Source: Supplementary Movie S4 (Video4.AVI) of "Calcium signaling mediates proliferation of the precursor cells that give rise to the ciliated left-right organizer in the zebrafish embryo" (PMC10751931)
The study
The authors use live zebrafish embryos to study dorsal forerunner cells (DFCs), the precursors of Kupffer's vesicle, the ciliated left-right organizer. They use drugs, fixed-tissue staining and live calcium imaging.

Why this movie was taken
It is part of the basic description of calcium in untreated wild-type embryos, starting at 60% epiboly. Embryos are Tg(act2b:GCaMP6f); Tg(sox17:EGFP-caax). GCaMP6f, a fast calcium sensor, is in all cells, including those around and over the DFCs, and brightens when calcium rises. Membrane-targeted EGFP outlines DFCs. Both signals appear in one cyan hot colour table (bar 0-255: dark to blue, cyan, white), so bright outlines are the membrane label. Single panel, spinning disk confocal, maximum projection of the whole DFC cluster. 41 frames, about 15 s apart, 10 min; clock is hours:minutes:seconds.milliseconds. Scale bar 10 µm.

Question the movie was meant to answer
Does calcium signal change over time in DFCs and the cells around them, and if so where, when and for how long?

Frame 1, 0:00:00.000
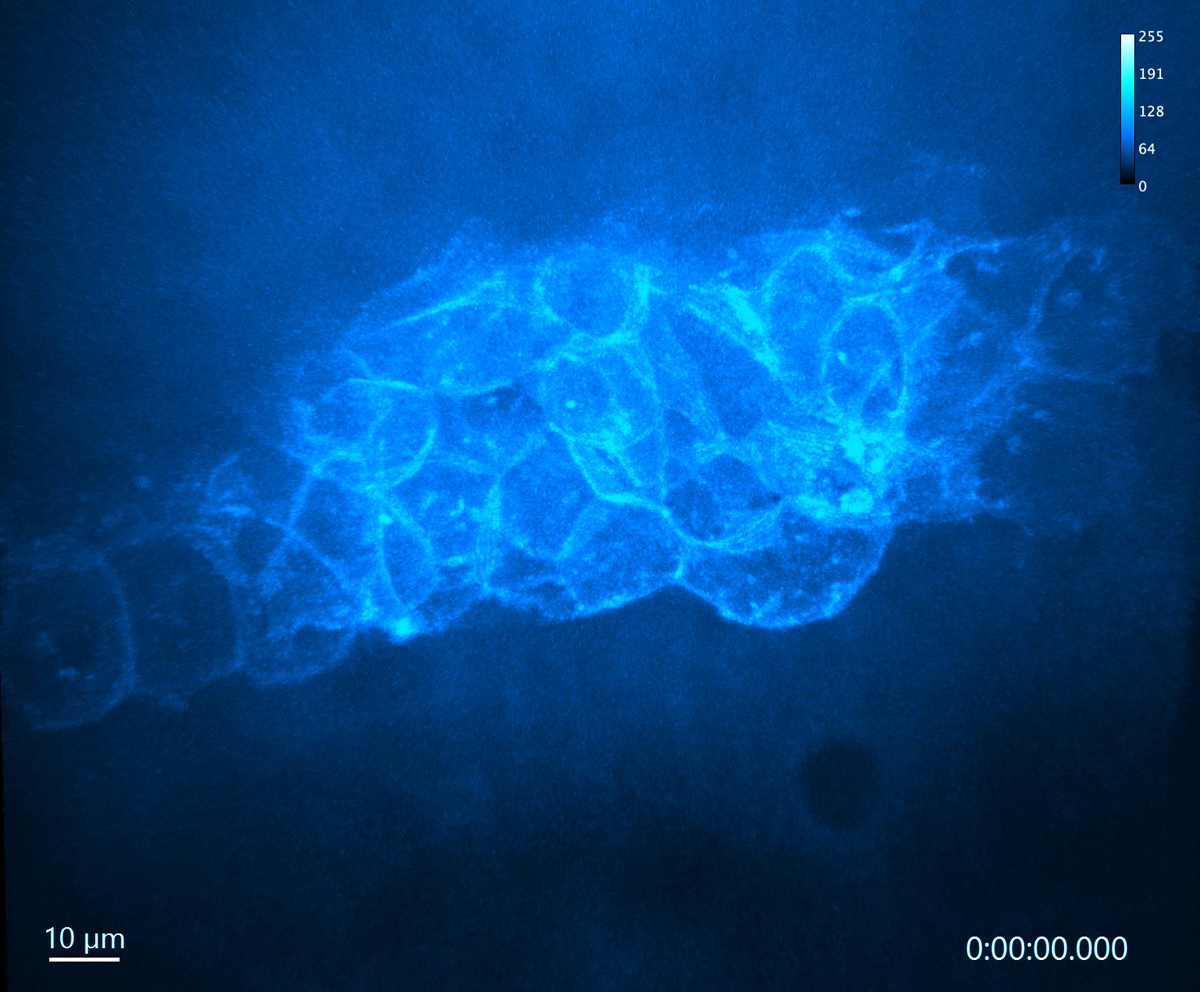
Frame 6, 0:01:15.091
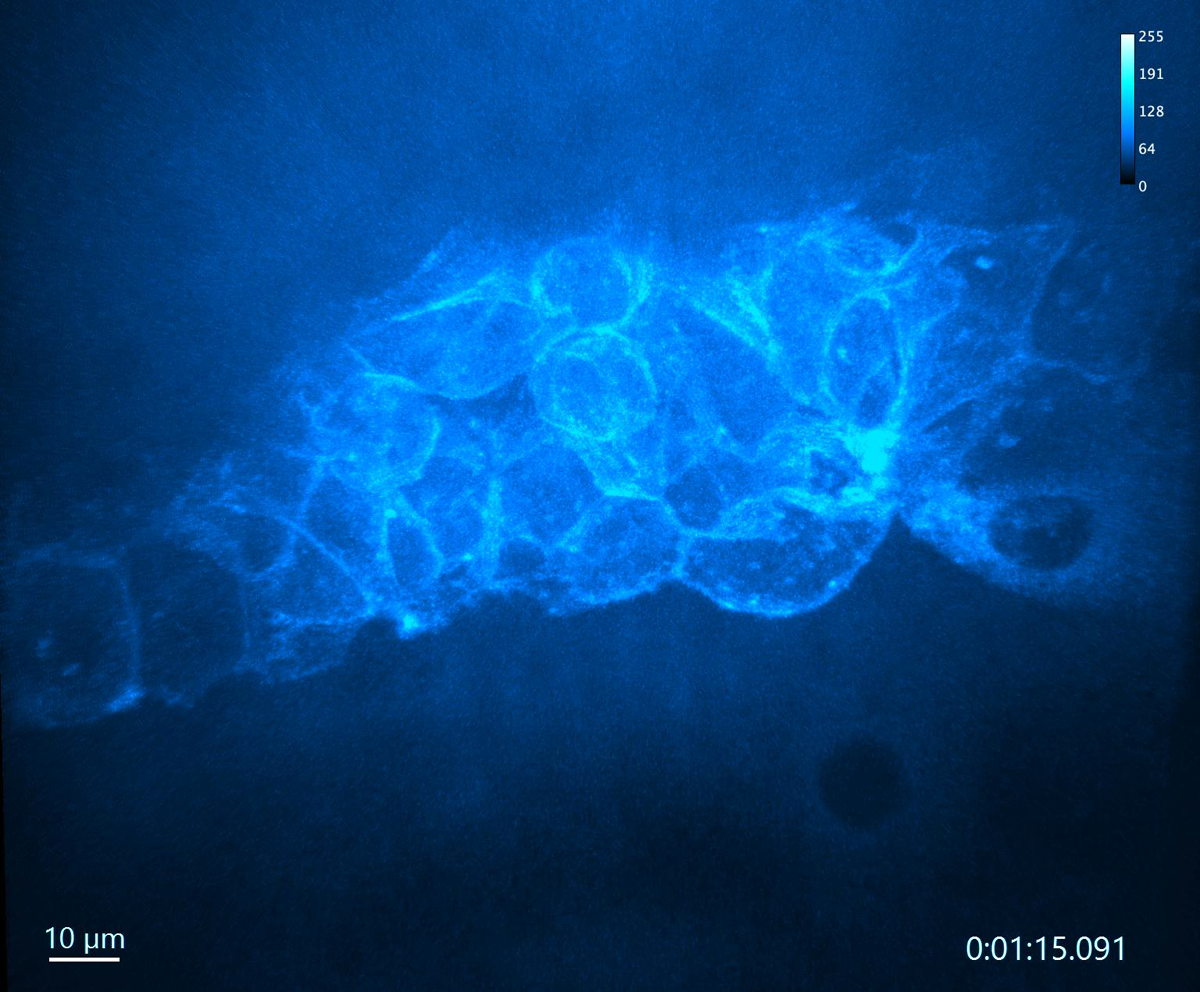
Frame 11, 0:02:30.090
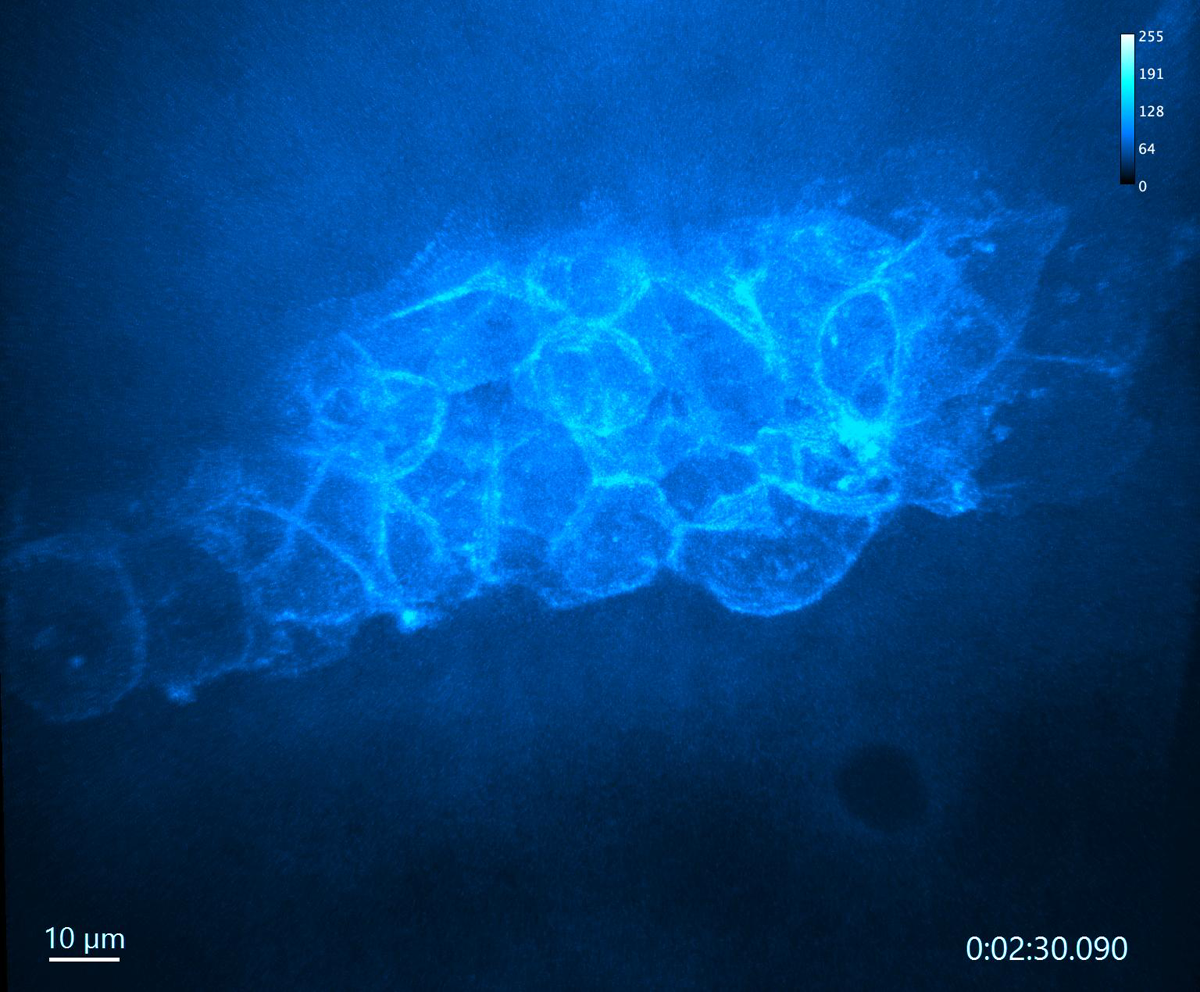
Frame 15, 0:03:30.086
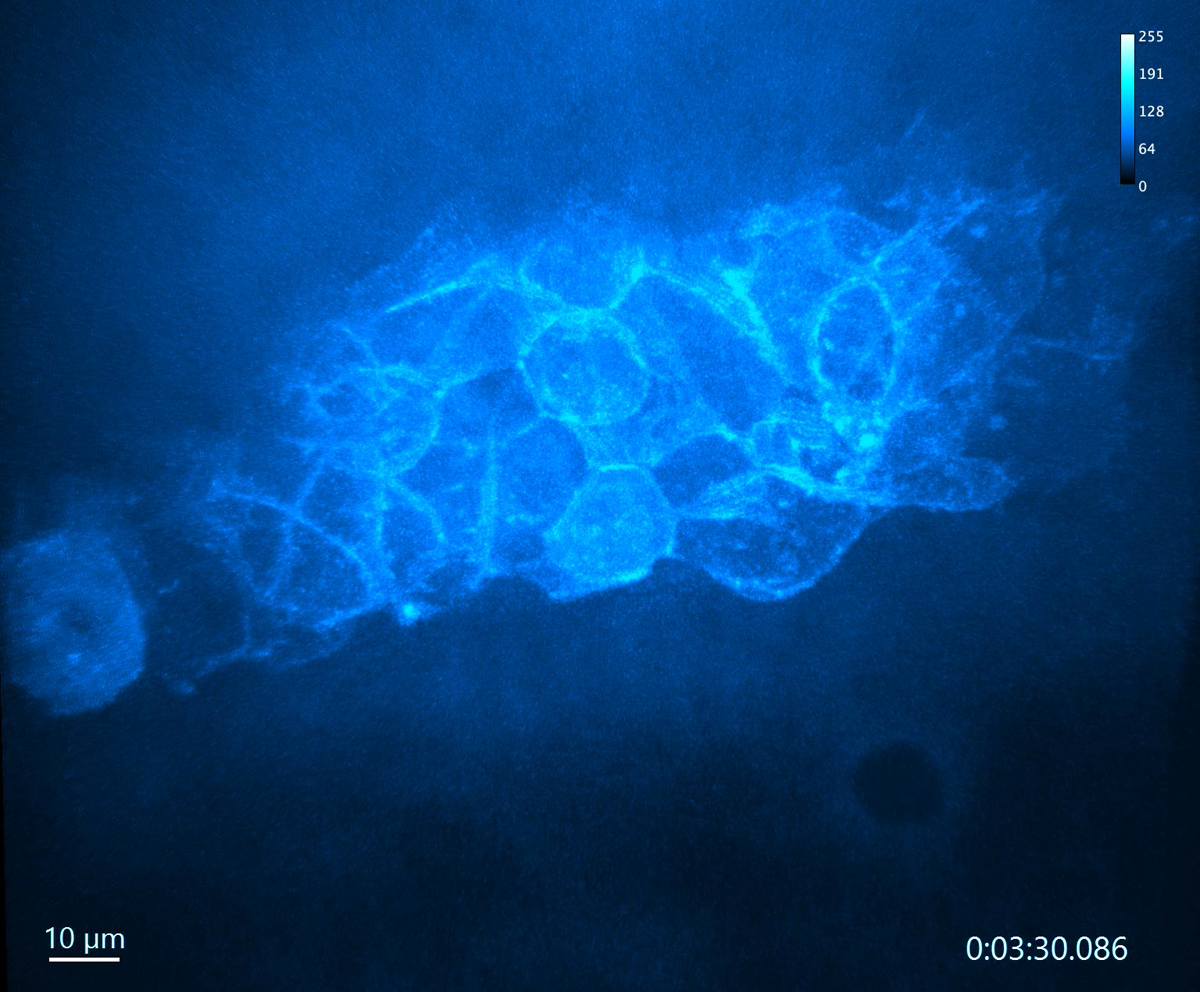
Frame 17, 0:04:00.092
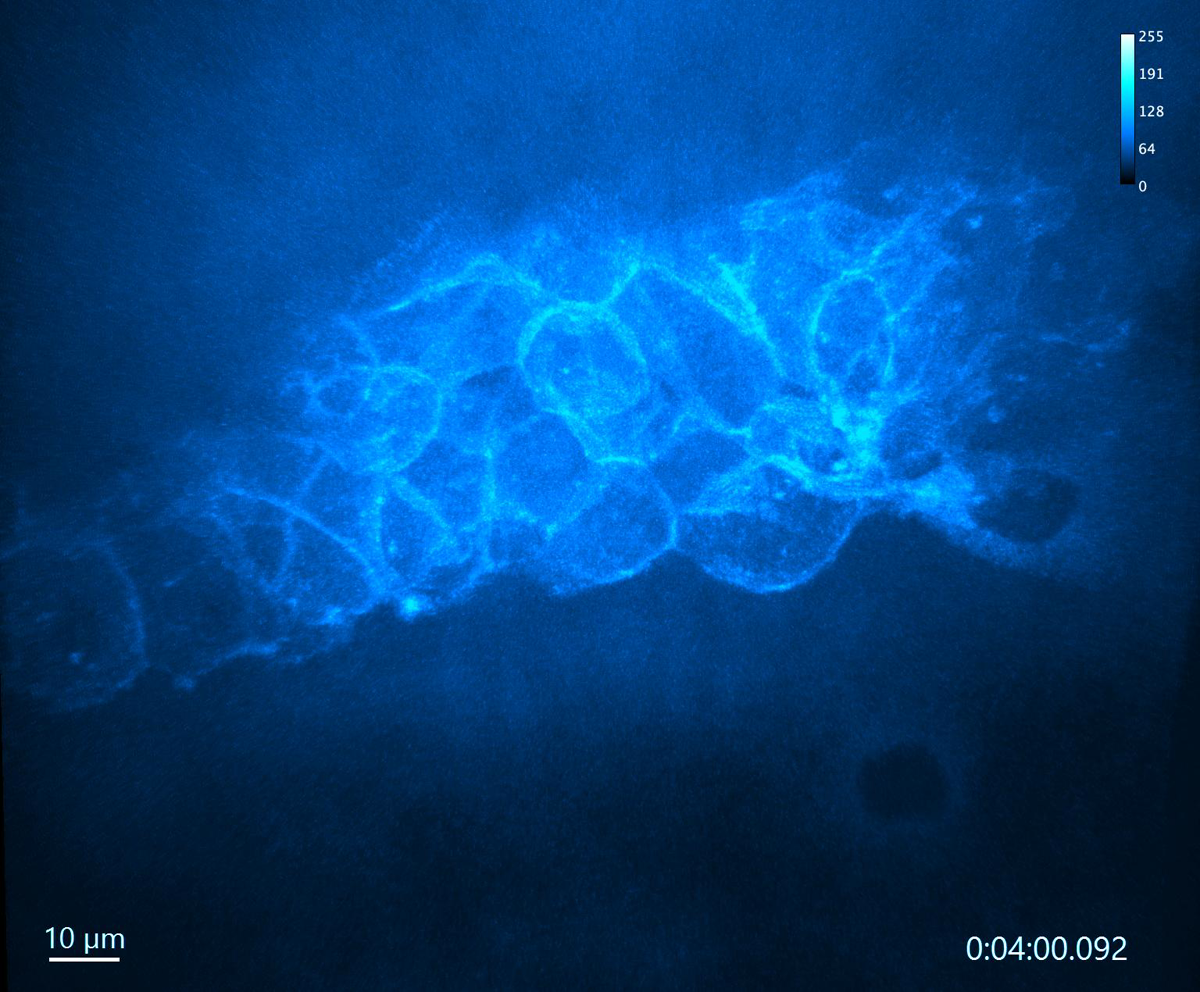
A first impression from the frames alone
Junctional patch condenses from a ragged membrane mass into a few discrete spots, a candidate apical attachment being remodelled. Seen: the patch begins as a broad, irregular mass surrounded by finely striated membrane. By about 5:00 it is a short chain of rounded spots, and these persist to the end while streaks on the flank side point toward it. Established: some DFCs keep apical contacts with the enveloping layer, and apical constriction precedes their detachment. Inference: the patch could be such a contact constricting, fragmenting or internalising membrane. That would explain why several surges in adjacent cells are brightest there. The notes treat it mainly as overlapping membrane.

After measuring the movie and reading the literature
Membrane patch sharpens into spots; one body shrinks
In one live zebrafish embryo, a bright membrane patch among left-right organ precursor cells sharpened into a few spots, mostly because the haze around them faded, while one body about 4 micrometres wide shrank to a small spot in roughly two minutes; the movie cannot show whether any of them anchors the cells to the overlying layer.

Dorsal forerunner cells (DFCs) leave the surface layer by apical constriction, and many stay tied to it by small apical attachments. The reader proposed that a bright membrane patch in this movie is such an attachment being remodelled.

The test that matters cannot be run: a maximum projection has no depth, and nothing marks junctions. The mechanism is untested.

The patch is real. It is visible in 41 of 41 frames of this one movie and ends as three compact spots. How it got there is less clear than the reader said, and less clear than I first thought. Total bright area at a low threshold and spot count there do not change, which argues against a mass breaking up. But only one of three spots, B, looks compact from the start, and its track reaches frame 1 only with a search radius of 1 um or more; with 0.7 um it stops at frame 14. The middle spot's age is unsettled.

Much of the sharpening is contrast. B's core loses about 5% of raw signal while its surround loses about a quarter (arithmetic). The display has a ceiling in all 41 frames that flattens the early patch. Selected foci also gain contrast in the two strongly fading drug movies, 6 of 6 each, and 4 of 6, mostly slightly, in the DMSO movie. In the reader's favour, the gain in this movie is stronger at the patch than elsewhere in the cluster.

One change is not just contrast. The lower body, about 4.6 by 3.4 um, shrinks from about 12 to 2 um2 by 2:00, re-widens to about 5 um2 around five minutes, then stays mostly at 2-3 um2. Its dark centre is weak, 8-10% in four of the first eight frames. This is one event.

Surges are not generally brightest there: the flat vegetal cell surges four times and B's surround responds in one. Co-movement with neighbouring DFCs decides nothing.

The nearest paper opened, PMC8460252, describes discrete long-lasting ZO-1/F-actin attachments in DFCs at this stage. The patch could be one. A fold, bleb or vesicle would look the same here; rapid DFC blebs are known, though at the cluster boundary. Cytokinetic bridges are less likely.

The source paper's Figs 6, 7 and S1-S4, its searched text and its movie captions do not mention the patch. Its original Z-series could settle the depth. I rate this as ordinary membrane foci made conspicuous by fading and projection, plus one small shrinkage of unknown identity.

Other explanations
1. Projection and overlap only. For: maximum projection, striated overlapping membranes, gap opening beside the patch. Against: the lower body shrinks locally. About 40% as the whole cause (overlaps with the best explanation).
2. Bleb, macropinocytic cup or vesicle for the lower body. For: about 4 um, closes in 1-2 min, re-widens; DFCs make rapidly retracting blebs, reported at the cluster boundary. Against: no tracer or depth; dark centre weak. About 35% for that event.
3. Cytokinetic bridge or midbody. For: bridges persist and cluster at the rosette centre. Against: later stage, no division seen at the patch. About 10%.
4. Calcium signal. For: one-frame flares near B at 6, 14, 18. Against: cores bright in surge-free frames. Below 5% for the spots.
5. Display, bleaching, drift. The cluster median falls 130 -> 105, and the ceiling compresses early contrast: a major part of the apparent sharpening, not of the lower body's shrinkage. Drift tracked; no repeated frames.

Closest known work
Nearest: PMC8460252 (Pulgar 2021), passages opened. Same: discrete long-lasting foci in DFCs during epiboly, left by apical constriction. Differs: ZO-1/F-actin label with depth there; unlabelled junctions in projection here. Left as new: at most one lower body, about 4 um, shrinking in about 2 min with re-widening, of unknown identity.
PMC4958335 (Zhang 2016), passages opened: rapid DFC blebs and protrusions, at the cluster boundary.
PMC7062744 (Rathbun 2020), passages opened: cytokinetic bridges at the KV rosette centre, same membrane line, later stage.
PMC10212091: search abstract only. That DFCs are highly endocytic is from memory plus a 1996 title in a reference list; a search found no DFC-specific paper.

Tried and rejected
My first draft said two compact spots existed from frame 1; rejected, since C starts as the wide lower body and B's link fails at 5 px. It also said the patch-only contrast gain was specific; weakened, since foci in other fading movies gain too. Summed-RGB metric dropped because blue saturates: its spot-count rise (rho 0.83) fell to 0.39 in green. Fragmentation by solidity or count: no clear effect. Co-movement: not discriminating; the dark-circle reference failed. Surge enrichment: 1 of 4 flat-cell surges; the frame-29 surge is a cell-sized band.

